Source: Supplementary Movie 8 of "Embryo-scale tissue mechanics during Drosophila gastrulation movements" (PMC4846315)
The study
The authors film whole living Drosophila embryos with multiview light-sheet microscopy (MuVi-SPIM) during early gastrulation, and use mutants, laser manipulation and modelling to ask how cell populations around the dorso-ventral axis behave and affect one another.

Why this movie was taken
It shows a snail twist (sna twi) double mutant, in which the ventral region has an ectodermal instead of a mesodermal fate, for comparison with wild type. The grey signal is the membrane marker Gap43::mCherry, which outlines cells. It is a single panel: one optical cross-section, taken at half embryo length from a fused 3D stack, with a ring of epithelial cells around the yolk. The dorsal and ventral sides are not labelled in the frames. The printed clock runs from -4.40 to 15.32 min over 59 frames, about 20 s apart; time 0 was aligned to wild type using other developmental markers. There is no scale bar.

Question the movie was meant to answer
How do the cells around the embryo's circumference change in shape and position over this period when the ventral cells lack mesodermal fate?

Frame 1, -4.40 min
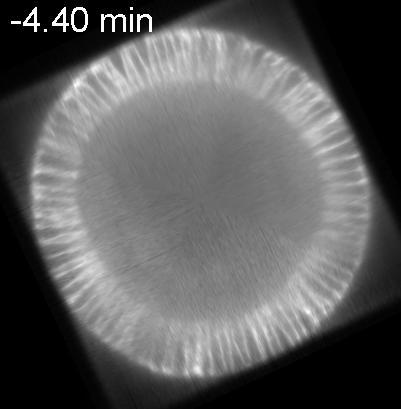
The embryo is still in late cellularisation: a single epithelial sheet, cut across at mid-length, surrounds the yolk. Gap43::mCherry marks the plasma membranes, and the lateral membranes run as radial lines from the outer, apical surface to the yolk. The cells are already narrow columns, about 0.3 of the embryo's radius tall, close to the companion wild-type embryo at this clock time.

In wild type, Dorsal activates Twist and Snail in the ventral cells. These drive pulsed apical actomyosin contraction through Fog, T48 and RhoGEF2, and the ventral cells constrict, lengthen, then shorten as they fold inward as mesoderm. Lateral ectoderm moves ventrally behind them, while the dorsal surface stretches along the circumference. Without Snail and Twist, the ventral cells take an ectodermal fate and should lack that contractile programme. The mutant therefore asks which lateral and dorsal changes are autonomous and which need the pull of the mesoderm.

For now the circumference looks mechanically near-balanced: cell height is similar all round, the outer surface is smooth, and no group of cells is indenting, constricted or flattened. Wild-type embryos look much like this before gastrulation, so the mutation has no visible effect yet. Nothing in cell shape yet tells ventral from dorsal. The patches with blurred membranes probably reflect uneven optical quality rather than distinct cell types.

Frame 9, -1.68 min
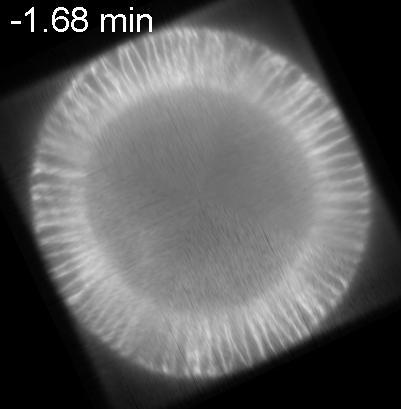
The whole epithelium is growing taller, and it is growing at the basal ends. The lateral membranes now reach further inward and the yolk's cross-section shrinks, while the apical outline stays put. Cell height rises steadily by roughly 15 per cent, by a similar amount around the ring.

Because the outer perimeter is fixed, the cellular ring gains cross-sectional area. That argues against columns simply narrowing to become longer, and fits late cellularisation: furrow tips probably still advance as exocytosis adds lateral membrane, enclosing more cytoplasm while the cells' bases remain open. Cells moving into this section along the long axis could contribute, which one section cannot exclude. The companion wild-type embryo lengthens all round over the same clock times, so this growth is not a product of the mutation.

No group of cells constricts apically, indents or flattens, and cells keep their places around the circumference to within about a quarter of a cell width. This near-uniform lengthening needs neither mesodermal fate nor its pull, and does not yet reveal the dorso-ventral axis.

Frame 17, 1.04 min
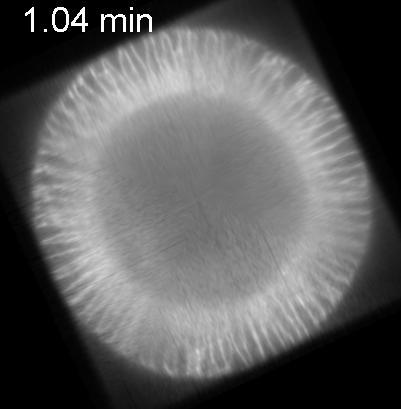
The cells are still lengthening basally, now past the time at which wild-type embryos start gastrulating. The apical outline holds while the basal boundary advances on the yolk from all sides, adding about another 12 per cent to cell height at the same absolute pace as before. The cellular ring again gains area at the yolk's expense, so the cells are probably still enclosing cytoplasm as lateral membrane is added.

Growth past time 0 does not mark a slow mutant: in the companion wild-type embryo, lateral and dorsal cells also keep lengthening through time 0, to about 0.42 of the radius at 1 min against 0.38 to 0.41 here. The two embryos are therefore close in stage.

The basal boundary looks more diffuse than before, possibly because cell bases lie at slightly different depths, but scattering in thicker tissue would look similar.

No arc of cells flattens its apices, constricts or indents. In wild type, ventral constriction would be starting about now; its absence fits the loss of Twist and Snail, but is too early to be decisive. Ventral and dorsal remain indistinguishable by shape.

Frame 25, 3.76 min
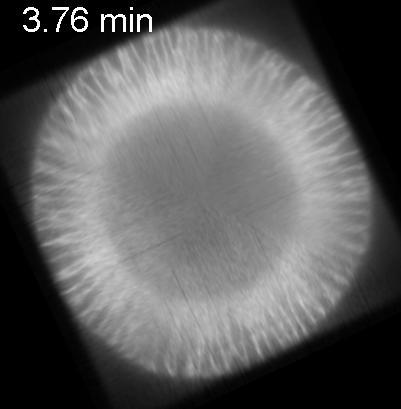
The cells keep lengthening basally without slowing. The yolk's cross-section shrinks further while the apical outline holds, adding roughly 12 per cent to cell height, the same absolute gain as in the interval before. Furrow tips are therefore probably still advancing; basal closure by actomyosin rings is not resolved by this membrane marker.

The lateral membranes remain radial, and cells keep their places around the circumference to within about a quarter of a cell width, so no clear drift toward one side has begun. Nor does any arc flatten, constrict or indent. In the companion wild-type embryo the ventral apices are already converging at this time, but the lateral cells have hardly moved either. The telling difference at this stage is therefore the missing ventral constriction, which strengthens the case that ventral cells lack the contractile programme; the still flanks say nothing yet. Without a labelled ventral side, a weak local difference could still be missed.

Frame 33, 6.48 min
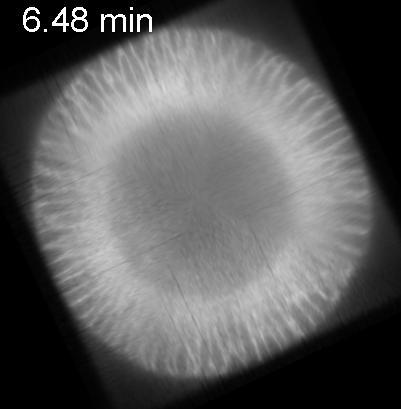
The cells are still lengthening basally, now more slowly. The apical outline is unchanged and the basal boundary has crept further into the yolk, adding roughly 7 per cent to cell height. This would fit lateral membrane growth nearing its end, although basal closure is still not resolved.

Cells on both flanks have begun to creep around the circumference toward the same pole, in opposite senses on the two sides. The shift is only about one degree, a fifth of a cell width, so it is tentative. If it has the wild-type sense, that pole is ventral. The columns move without leaning: their lateral membranes stay broadly radial.

In the companion wild-type embryo, the ventral side has flattened and is about to fold, lateral cells are only just starting to move, and the dorsal surface has not yet stretched. Here there is no constriction or indentation, which is harder to explain by a short delay because cell heights in the two embryos are similar. It fits ventral cells lacking Twist- and Snail-driven apical contraction. The small shift of the flanks suggests that lateral cells may not need that contraction to start moving.

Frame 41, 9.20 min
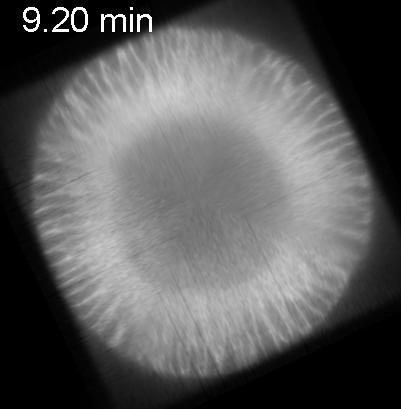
The lateral cells on both flanks are now moving toward one pole, although nothing folds there. Over this interval the columns on each side travel about 1.5 degrees around the circumference, a quarter to a third of a cell width, in opposite senses. This converging movement has the sense of wild-type ventral displacement, so it probably marks the ventral pole. Membranes stay radial as they go, so whole columns shift rather than just their apices.

The companion wild-type lateral cells move about three times as far over the same time, behind a furrow that is folding in. Loss of mesoderm therefore slows the shift without abolishing it. The remaining movement could come from the lateral cells' own contractility, or from convergence as germband extension begins; one section cannot separate these.

The epithelium has nearly stopped growing taller, with the basal boundary adding about 6 per cent to cell height, which supports lateral membrane addition running down. Scattered unequal apical widths could reflect local jostling or cells passing through the section.

No arc invaginates. The dorsal cells stay tall, but wild-type dorsal cells are just as tall at this time, so their lack of thinning says nothing about mesodermal pull.

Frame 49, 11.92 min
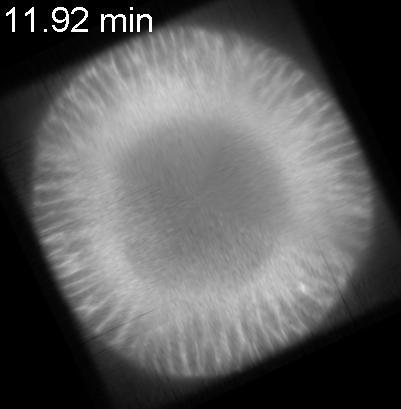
The lateral cells speed up toward the probable ventral pole. Columns on each flank move another 2 to 3 degrees, about half a cell width, so the total is now nearly one cell width per side. The ventral arc has narrowed by about an eighth since the start and the dorsal arc has widened by nearly a tenth. Ventral cells neither fold in nor become much taller, so narrowing probably sends cells out of this section along the long axis, as convergence and extension of the germband would.

The companion wild-type flanks move some 10 degrees over the same interval as the mesoderm is internalised. Mesodermal invagination therefore probably supplies much of the speed, while lateral ectoderm also moves without it. In other work, snail or twist snail mutants retain no ventral contractility (PMC11081494), which makes a residual ventral pull an unlikely cause here.

The epithelium has almost stopped growing taller: the basal boundary shifts by little more than its own blur, which fits the end of net lateral membrane addition. Dorsal cells keep their height despite the wider arc. Wild-type dorsal cells are also still tall now, so this does not test whether dorsal flattening needs the mesoderm.

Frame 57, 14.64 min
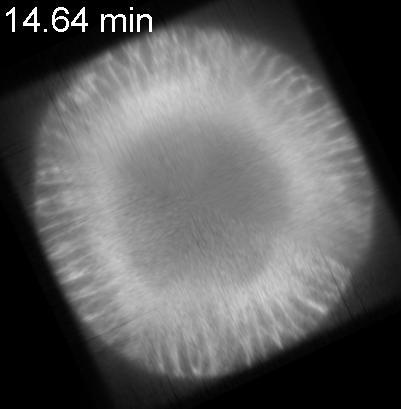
The ectoderm on both flanks now moves quickly toward the probable ventral pole, with each side travelling another 4 to 5 degrees, most of a cell width, without any furrow. Since the start, the ventral arc has narrowed by nearly a fifth and the dorsal arc has widened by about a quarter. Cell height and the yolk's cross-section stay within their blur, so narrowing ventrally should push tissue out of the section along the long axis. Convergence in early germband extension would probably do this; in twist mutants, polarised intercalation is robust to losing the mesoderm's pull (PMC11081494).

The flanks have moved 8 to 9 degrees in all, against about 19 to 24 in the companion wild-type embryo. Lateral displacement is thus reduced and later, but not abolished. The dorsal widening approaches wild type's; whether each cell widens or cells enter the section cannot be told here.

Near the apices the evenly spaced membranes give way to unequal gaps, with some broad, almost rounded profiles beside narrow columns. Some persist and are carried ventrally with their neighbours. Mitotic rounding is unlikely, because lateral ectoderm first divides about 32 min into germband extension (PMC11081494), and I see no divisions.

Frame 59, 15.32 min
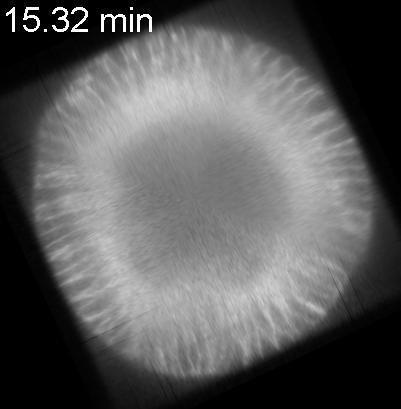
The lateral ectoderm is still moving toward the probable ventral pole as the movie ends, at about 2 degrees per minute near the middle of each flank, the fastest of the whole movie. Cell height and the yolk's cross-section do not measurably change, and no arc furrows or flattens.

Local shapes change within this movement. Some broad, closed profiles near the apices give way within about 40 s to narrower columns, while a broad dorsolateral profile keeps its shape and is carried along with its neighbours. Fast turnover fits tapering or tilted cells passing through the section, probably as germband extension carries tissue along the long axis, though a single cross-section cannot separate movement from reshaping.

By the end of the movie, then, the cells have lengthened around the whole ring, and both flanks have shifted about 10 degrees ventrally, some two cell widths, compared with 21 to 26 degrees in the companion wild-type embryo. That supports mesodermal invagination speeding and enlarging the lateral displacement, but not being required for it.

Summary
In wild type, Dorsal turns on Twist and Snail ventrally. Apical actomyosin then constricts those cells, and as the mesoderm folds inward, lateral cells move ventrally and the dorsal surface stretches. In this double mutant the ventral cells lack that programme, and no furrow forms, yet the lateral cells still move.

From -4.40 to about 4 min the cells lengthen steadily at their basal ends while their apices stay at a fixed perimeter, probably as lateral membrane is still being added during late cellularisation. Lengthening slows by 6.48 min and levels off by about 11.92 min. By then cell height has risen by about two thirds, and the yolk's cross-section has shrunk to about half. The companion wild-type embryo lengthens similarly outside its furrow.

From about 6 min, and clearly by 9.20 min, cells on both flanks move around the circumference toward one pole, probably ventral. They accelerate to about 2 degrees per minute by the end. The ventral arc narrows by about a fifth and the dorsal arc widens by about a quarter, with no folding and no dorsal thinning. Cells also become locally unequal near their apices.

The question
Largely answered. Shape: cells around the whole circumference lengthen to similar heights (compare -4.40, 1.04, 6.48 and 11.92 min) and hold that height to 15.32 min. No ventral-type constriction or folding appears. Dorsal cells stay tall, but so do wild-type dorsal cells over this period, so dorsal flattening is not tested.

Position: columns stay radial but shift ventrally on both sides, by about 1 to 1.5 degrees between 6.48 and 9.20 min and about 10 degrees in all by 15.32 min, some two cell widths. The companion wild-type flanks shift 21 to 26 degrees. Lateral displacement is therefore slower and smaller without mesoderm, but not abolished. The pole is inferred from the movement, since the axis is unlabelled, and this is one embryo of each genotype, seen in one section.

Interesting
1. Lateral ectoderm converges ventrally with no furrow to pull it. Contraction by the lateral cells themselves, or convergence as germband extension begins, could drive it; the steady acceleration and late peak favour the second. Confidence that the movement occurs is high; confidence in its cause is low. Tracking cells with myosin over the whole surface, in sna twi embryos with and without antero-posterior patterning, would separate these.

2. The cellular ring gains almost half again its cross-sectional area, continuing past time 0. Cells probably enclose more cytoplasm, so lateral membrane growth probably runs on past time 0, in wild type as well as here. Confidence is moderate, because movement along the long axis could contribute and the basal edge is blurred. Imaging basal myosin rings with membranes in 3D would test it.

3. Some broad apical profiles near 14.64 min are gone by 15.32 min, while others persist and are carried ventrally. They could be tilted or intercalating cells crossing the section, rather than mitotic rounding, since lateral ectoderm divides later in other work (PMC11081494). Confidence is low to moderate. Tracking cells in the full stack with a histone marker would separate these.

